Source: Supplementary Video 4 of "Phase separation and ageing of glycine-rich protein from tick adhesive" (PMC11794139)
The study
Hard ticks secrete a protein-rich saliva that hardens into a cement cone holding them to the host. The authors chemically synthesised one glycine-rich saliva protein of Ixodes scapularis without its signal peptide (tick-GRP77, 77 amino acids) and test in vitro how its solutions behave when concentrated by evaporation or exposed to salts. No cells are present.

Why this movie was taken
It is a droplet evaporation assay at a high starting concentration. A 2-µl sessile droplet of 500 µM tick-GRP77 in phosphate-buffered saline dries on a glass slide made hydrophobic with a silane. In this assay, evaporation steadily raises the protein concentration at the droplet boundary. Single greyscale panel, apparently bright-field; no fluorescent marker is shown. The clock runs from 0.00 to 17.25 s over 70 frames (about 0.25 s apart); the time since droplet deposition at 0.00 s is not stated. Scale bar 25 µm. The frames do not label which side is the droplet interior.

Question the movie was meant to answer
How do the appearance and arrangement of the material in the field change, if at all, while a concentrated protein droplet evaporates on a hydrophobic surface?

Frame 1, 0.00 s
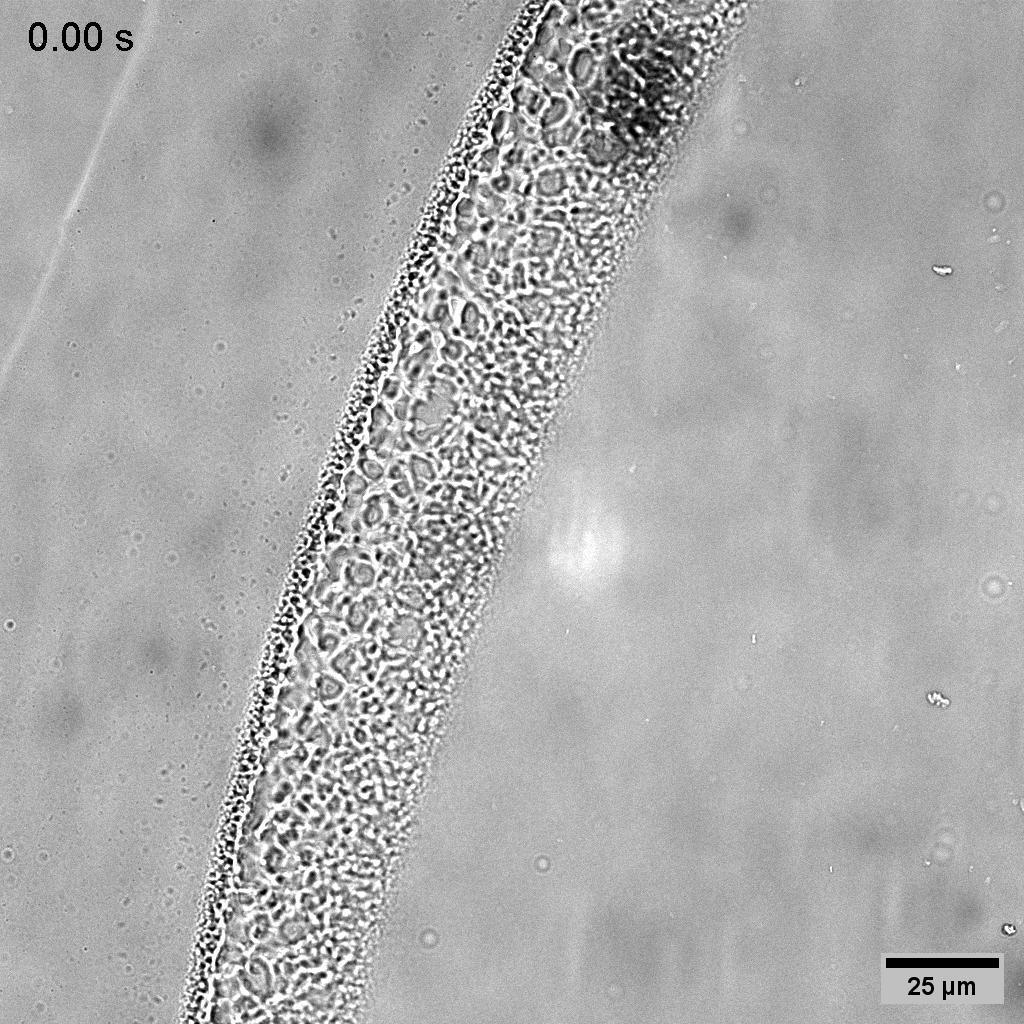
The system is a drying droplet of one saliva protein, tick-GRP77, in buffered saline, with no cells. Many glycine-rich proteins are intrinsically disordered, which is thought to help them phase-separate when adhesives form (PMC11772090): crowding, or salt that screens their charges, lets many weak contacts split them into a protein-rich and a dilute phase. A sessile droplet typically loses water fastest near its contact line, where outward flow also delivers solute, so protein and salt should both build up there. The assay probes what the protein becomes under that crowding, a possible stand-in for saliva hardening into cement.

At clock zero the protein has probably already demixed: a densely textured band about 45 µm wide separates two largely smooth regions. Rounded, packed domains several micrometres across lie nearer its sharp, finely beaded margin, grading into micrometre-scale grains toward the diffuse margin. The sharp margin is probably not the contact line. A thin bright line runs parallel to it, about 70 µm beyond, and is the better candidate. In the study's labelled, more dilute droplet, the protein first builds a clear, bright ring inside such a line, and the solution demixes at that ring's inner edge. By analogy, the smooth strip outside the beads is probably a concentrated protein ring, and bulk solution lies beyond the diffuse margin. Contrast here reflects refractive index, so it cannot by itself distinguish liquid condensates from gel, aggregate or salt-related structure.

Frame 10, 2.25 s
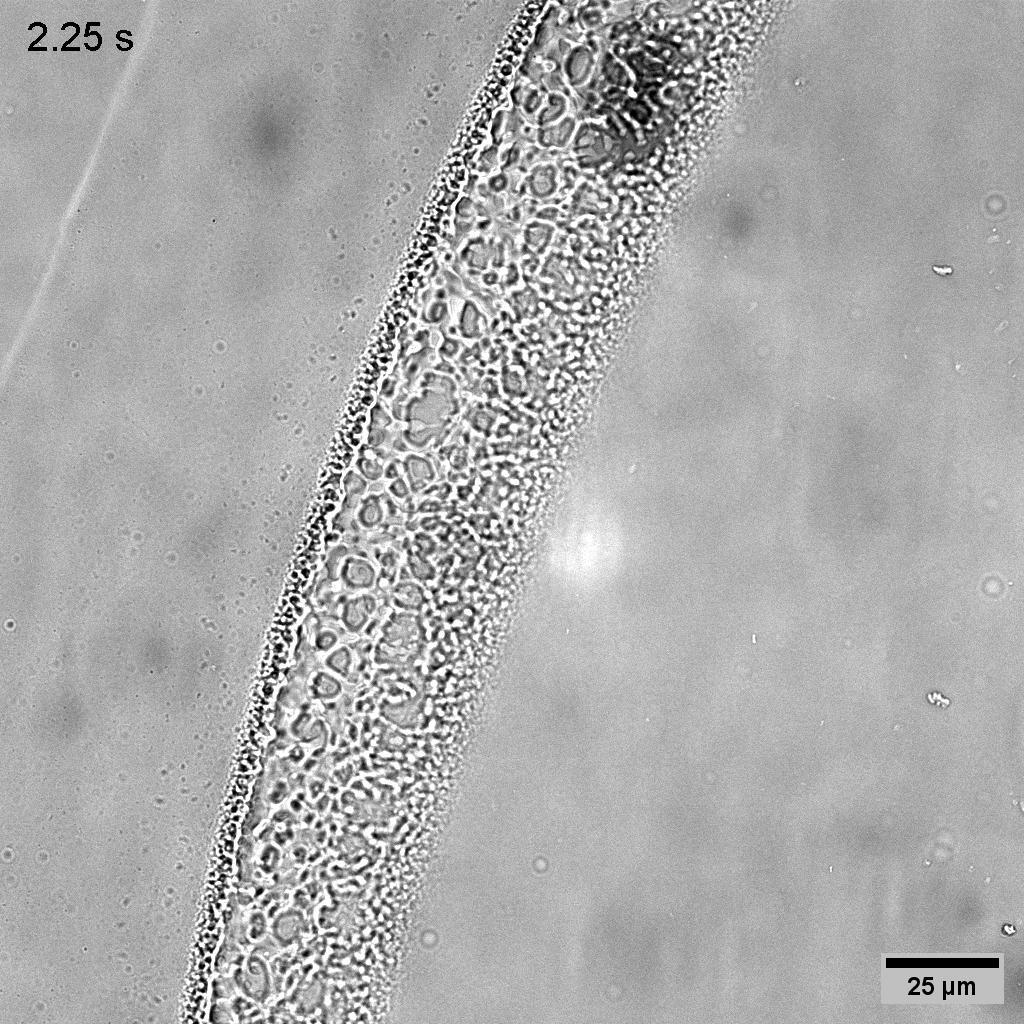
The demixed zone is spreading into the adjoining smooth solution, so more of the protein is probably crossing its threshold for phase separation as water leaves. The diffuse margin advances about 6 µm in 2.25 s, just under 3 µm/s, while the beaded margin stays put. The demixed material itself moves the other way: pockets and grains creep outward toward the beads at a few tenths of a micrometre per second, fastest among the younger grains. The band therefore widens by forming new grains at its inner front, not by sliding inward, and the outward creep fits flow toward an evaporating edge. This supports the reading that bulk solution lies beyond the diffuse margin.

Behind the front, the texture coarsens: mid-band grains give way to larger rounded or irregular domains, and some existing ones enlarge. Merging within seconds suggests fluid phases that lower their interfacial area, although ripening or wetting of the glass could contribute. The rounded domains could be protein-rich or dilute pockets in a protein-rich matrix. The beaded margin barely changes, as expected if it borders a more concentrated, less mobile ring.

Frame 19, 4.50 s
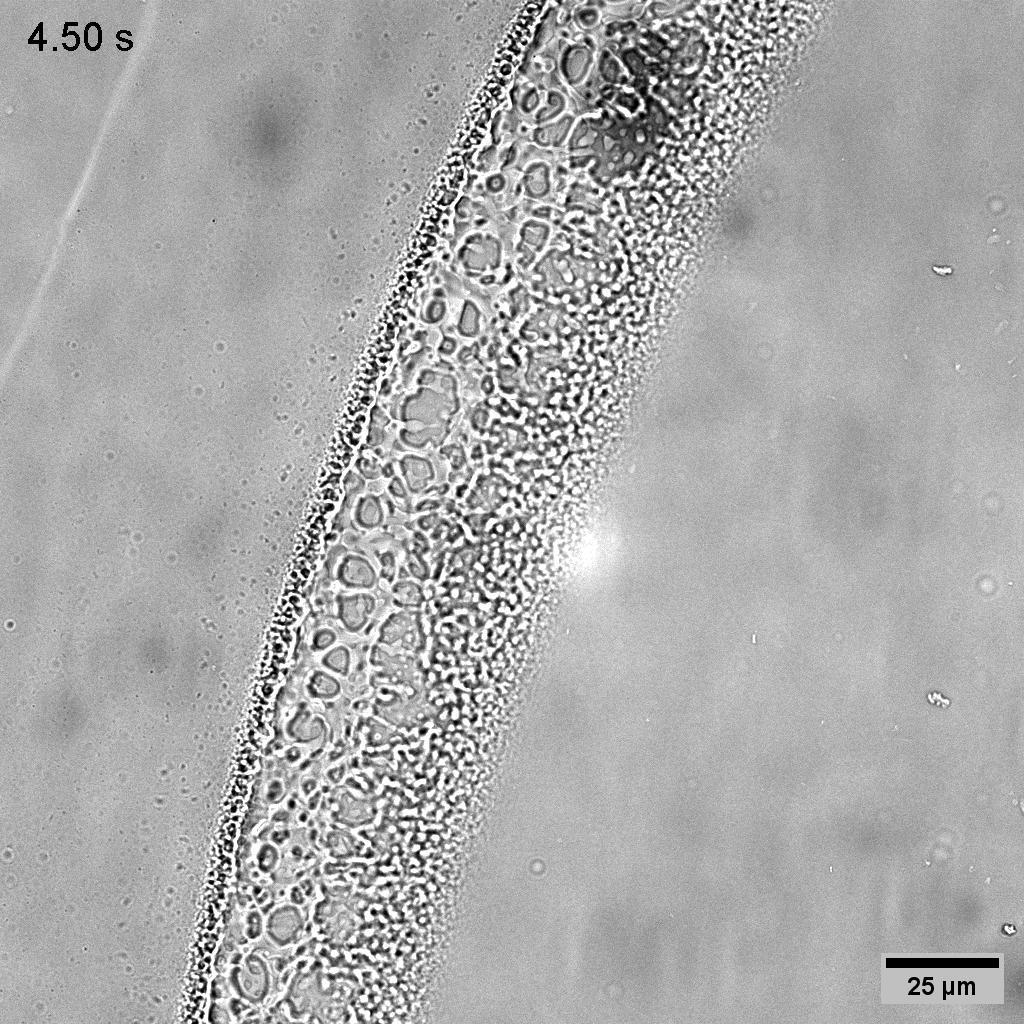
The protein keeps demixing inward: the diffuse front gains another 8–9 µm at just under 4 µm/s, somewhat faster than before, while the beaded margin stays fixed. A sustained advance suggests that water loss still pushes fresh solution past its threshold. Outward delivery of protein and salt probably helps, since the grains behind the front keep drifting toward the beads at about 0.2–0.5 µm/s. Fine grains appear at the front, and the zone they occupied earlier now holds larger grains joined into short, winding chains, so distance from the front roughly records the material's age.

Nearer the beads, change is slower. Some domains gain cleaner outlines, and one cluster resolves into a single rounded domain about 9 µm across, consistent with local merging. Neighbours keep their arrangement and angular or lobed shapes while shifting outward together by about half a micrometre to one micrometre. In the study's labelled dilute droplet, two condensates a few micrometres wide fuse and round up within about 5 s of touching, so this older material is probably more viscous, partly gelled or held by the glass. That tempers the earlier inference of fluidity, which best fits the younger inner zone.

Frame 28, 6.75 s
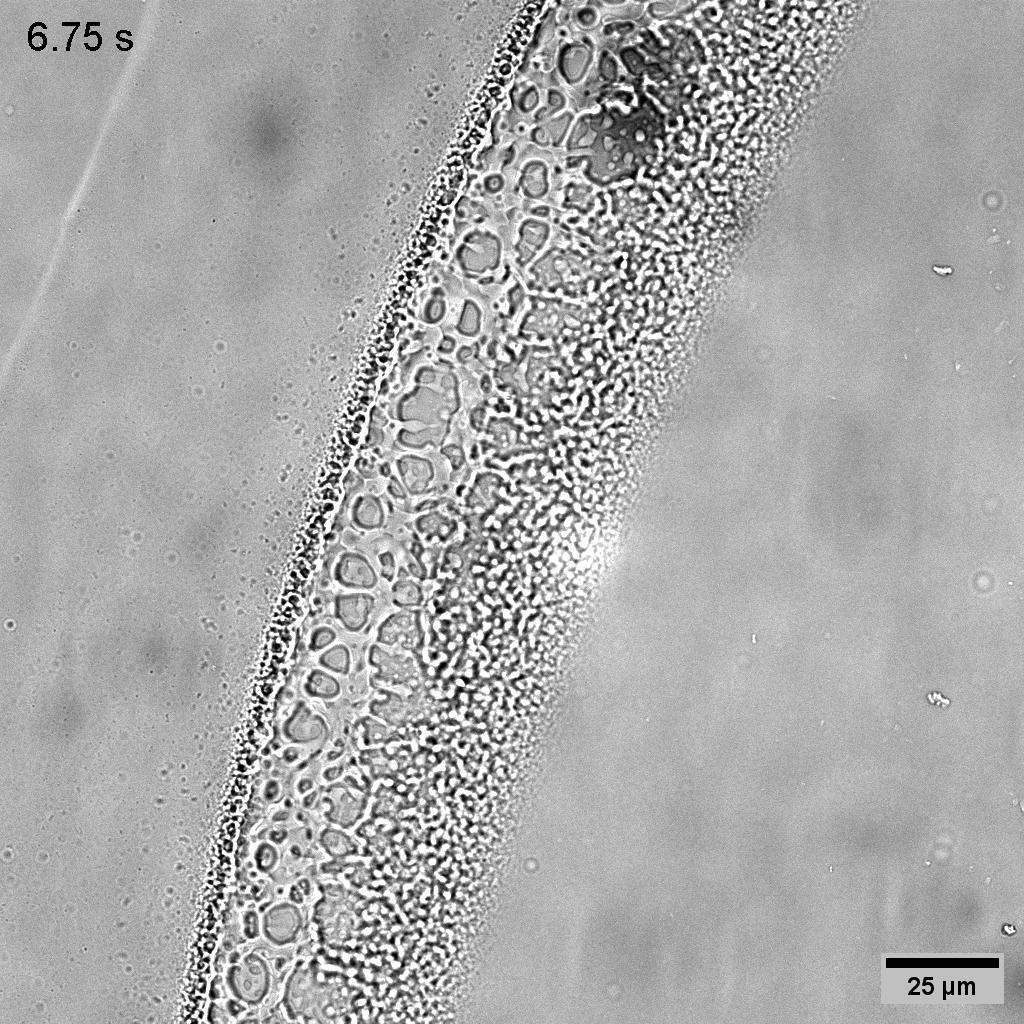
The protein keeps demixing into fresh solution: the diffuse front moves inward another 7–8 µm, about 3 µm/s, so the process remains near its earlier pace, and the beaded margin stays fixed. Water loss is therefore probably still driving new protein past its threshold, with fine grains appearing first and then thickening and linking into winding chains, all drifting slowly outward.

Coarsening follows the front inward. Along the inner side of the large-domain zone, smooth pockets enlarge at the expense of the granular texture and gain clearer, scalloped outlines, some still holding small bright grains. Because these grains look like those of the granular zone, the pockets are more plausibly dilute solution enclosed by a continuous protein-rich network, though nothing here labels the protein. In one older, rounded pocket a small bright spur retracts into the surrounding network until it is gone, as surface tension would pull in a viscous fluid. The partitions of the largest lobed domain persist, and most older domains keep their angular shapes as they creep outward, so that material probably relaxes slowly rather than being fully solid.

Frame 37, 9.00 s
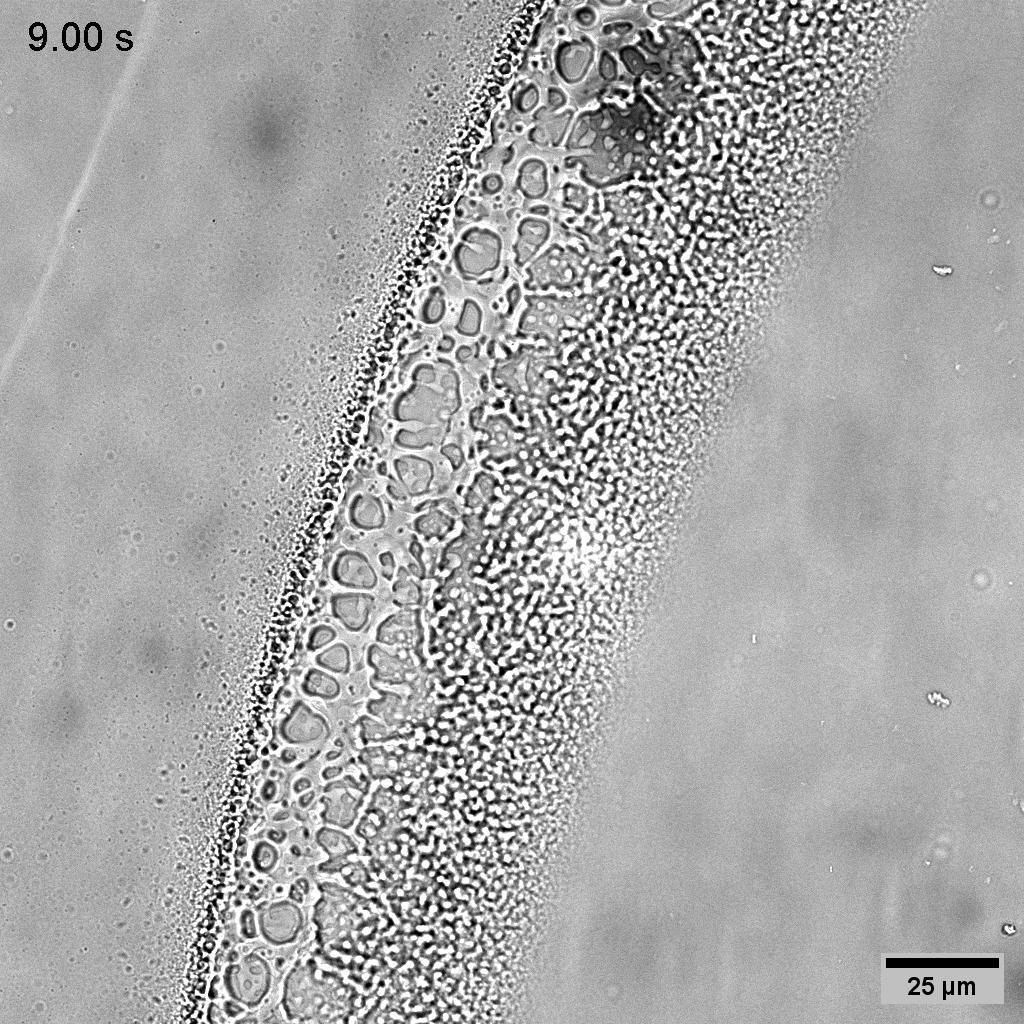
The protein's demixing is probably speeding up: the diffuse front moves roughly 11–12 µm farther into the smooth solution, about 5 µm/s against 3–4 µm/s before. As water leaves, a broad region of solution may be nearing its threshold together, so the front would mark where solution turns unstable. The grains behind it drift outward at about 0.3 µm/s, opposite to the front, so the advance is not material being pushed inward. The wide fringe of fine grains ahead of coarser material fits this.

Behind the front, parts of the winding texture now look more like separate, rounded grains, especially beside the older pockets. Strands breaking up and rounding would suggest a young phase still able to flow, although a focus change could exaggerate it. Most older domains keep their outlines, and neighbours still touch without merging, again pointing to slow relaxation or adhesion to the glass.

A second change now starts in the smooth strip outside the beads: fine dark specks multiply there and spread outward, and a few similar dots appear in the smooth network between pockets. If that strip is the concentrated protein ring, the specks are probably tiny dilute droplets forming inside dense protein. In other condensates, slow diffusion during a composition change makes dilute droplets nucleate within the dense phase (PMC9908939).

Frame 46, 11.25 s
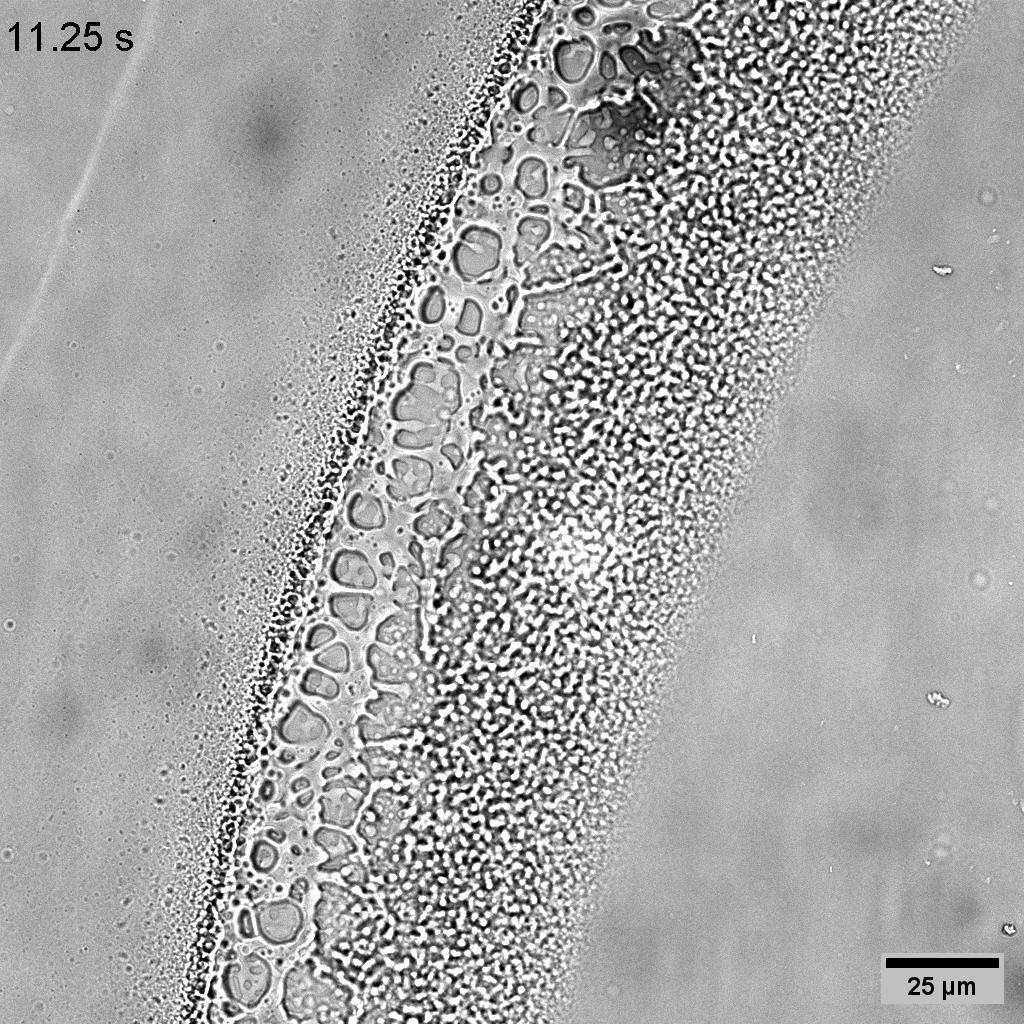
The protein keeps demixing into fresh solution, and the separated zone is now about 90 µm wide, roughly twice its starting width. Its diffuse front gained another 10 µm, about 4.5 µm/s, slightly slower than in the last interval but still above the early pace of about 3 µm/s, as expected if continuing water loss brings the bulk solution ever closer to its threshold.

Just behind the front, faint grains gain contrast, then thicken and join into short, winding strands of fairly even spacing. That pattern could reflect spinodal decomposition, in which unstable solution separates everywhere at once, but densely nucleated droplets that touch and fuse could look similar.

Farther back, smooth pockets keep taking over granular territory, more slowly than the front moves. Beside one, broken grains line up into a nearly continuous wall, as expected if small domains merge onto a neighbouring phase. The thin walls between older pockets mostly persist, again pointing to slow relaxation or adhesion to the glass. Outside the beads, the specks keep multiplying and reach about 17 µm into the smooth strip, so the probable protein ring is also still changing.

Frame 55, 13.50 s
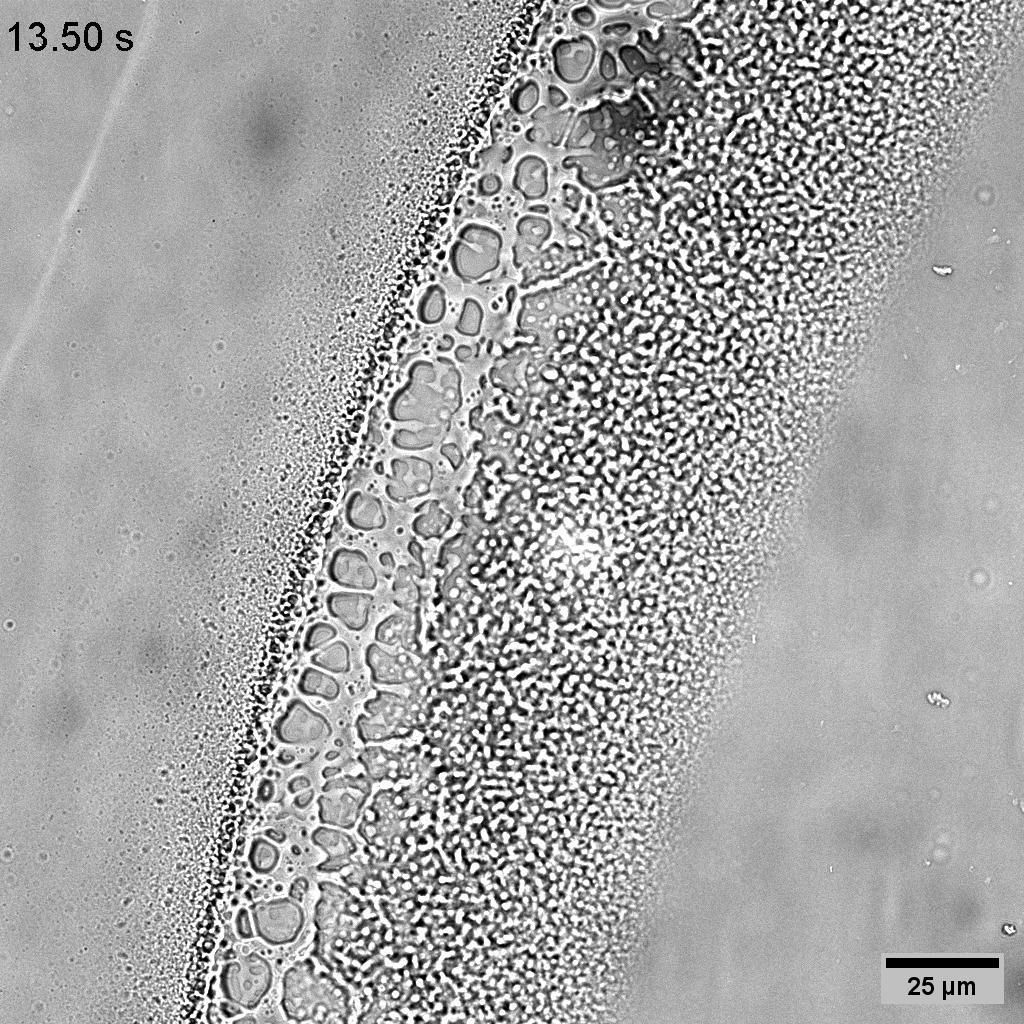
The protein keeps demixing, again a little faster: the diffuse front gains another 12 µm, just over 5 µm/s, and the separated zone is now roughly 100 µm wide, with the beaded margin fixed. Fresh solution is therefore not yet limiting, and water loss probably still drives the change.

Because the front keeps advancing, the band can be read as a time series. Texture spacing grows from a little under 2 µm at the front to about 2.5–2.7 µm within 20 µm, material some 5 s old, and then levels off: it is only about 3 µm in the oldest granular material. The young phase therefore coarsens quickly and then nearly stalls, as expected if droplets or strands become more viscous as they lose water, or can no longer reach each other.

Conversion into smooth pockets lags, so the granular zone widens. The wall beside one pocket, assembled earlier from grains, becomes smoother and slightly shorter at its inner end, as surface tension would produce in a viscous fluid. Nearer the beads, pocket outlines and thin partitions are almost unchanged, consistent with older protein that is stiffer or held by the glass. The specks in the outer strip now reach about 22 µm beyond the beads.

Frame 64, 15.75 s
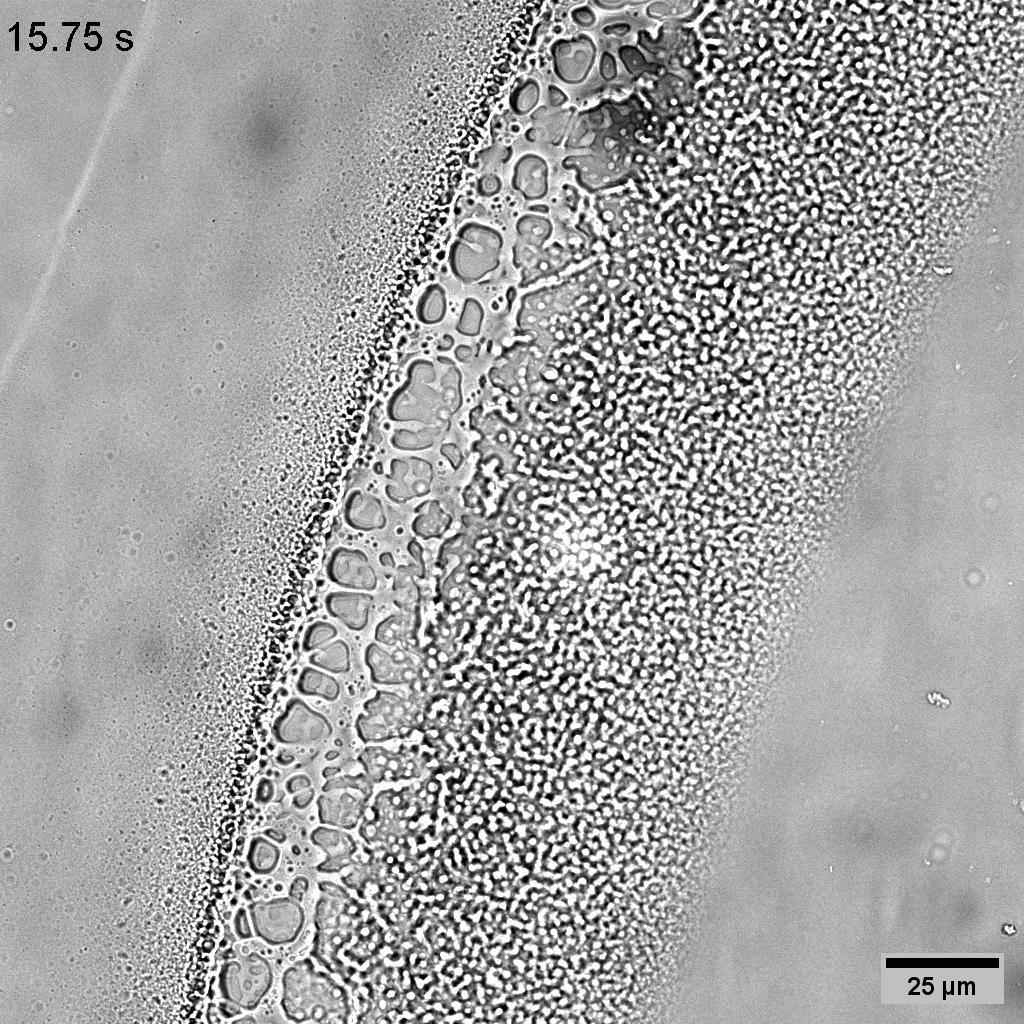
The protein is still demixing into fresh solution: the diffuse front gains another 9–10 µm, about 4 µm/s, making the separated zone roughly 110 µm wide, with the beaded margin fixed. The grains behind it still drift outward at about 0.2 µm/s, against the front's direction, so a wave of phase separation explains the advance better than bulk material being pushed inward. The front also overtakes stationary specks. These stay put while nearby grains drift, so they are probably stuck to the glass and say little about the solution.

Solution that was smooth 2 s ago now holds fine grains, and grains just behind them thicken and touch, so fresh condensation and coarsening probably run together. Conversion into smooth pockets stays slow and local. Near one pocket, grains have consolidated into a clearer wall, while the older wall assembled earlier recedes slightly at its inner end, both consistent with a viscous phase reducing its interface. Pockets near the beads hardly change shape and their outward creep has nearly stopped, so the oldest protein still appears stiff or held by the glass, although optical contrast alone cannot establish gelation. The speck zone outside the beads has stopped widening, though it grows denser.

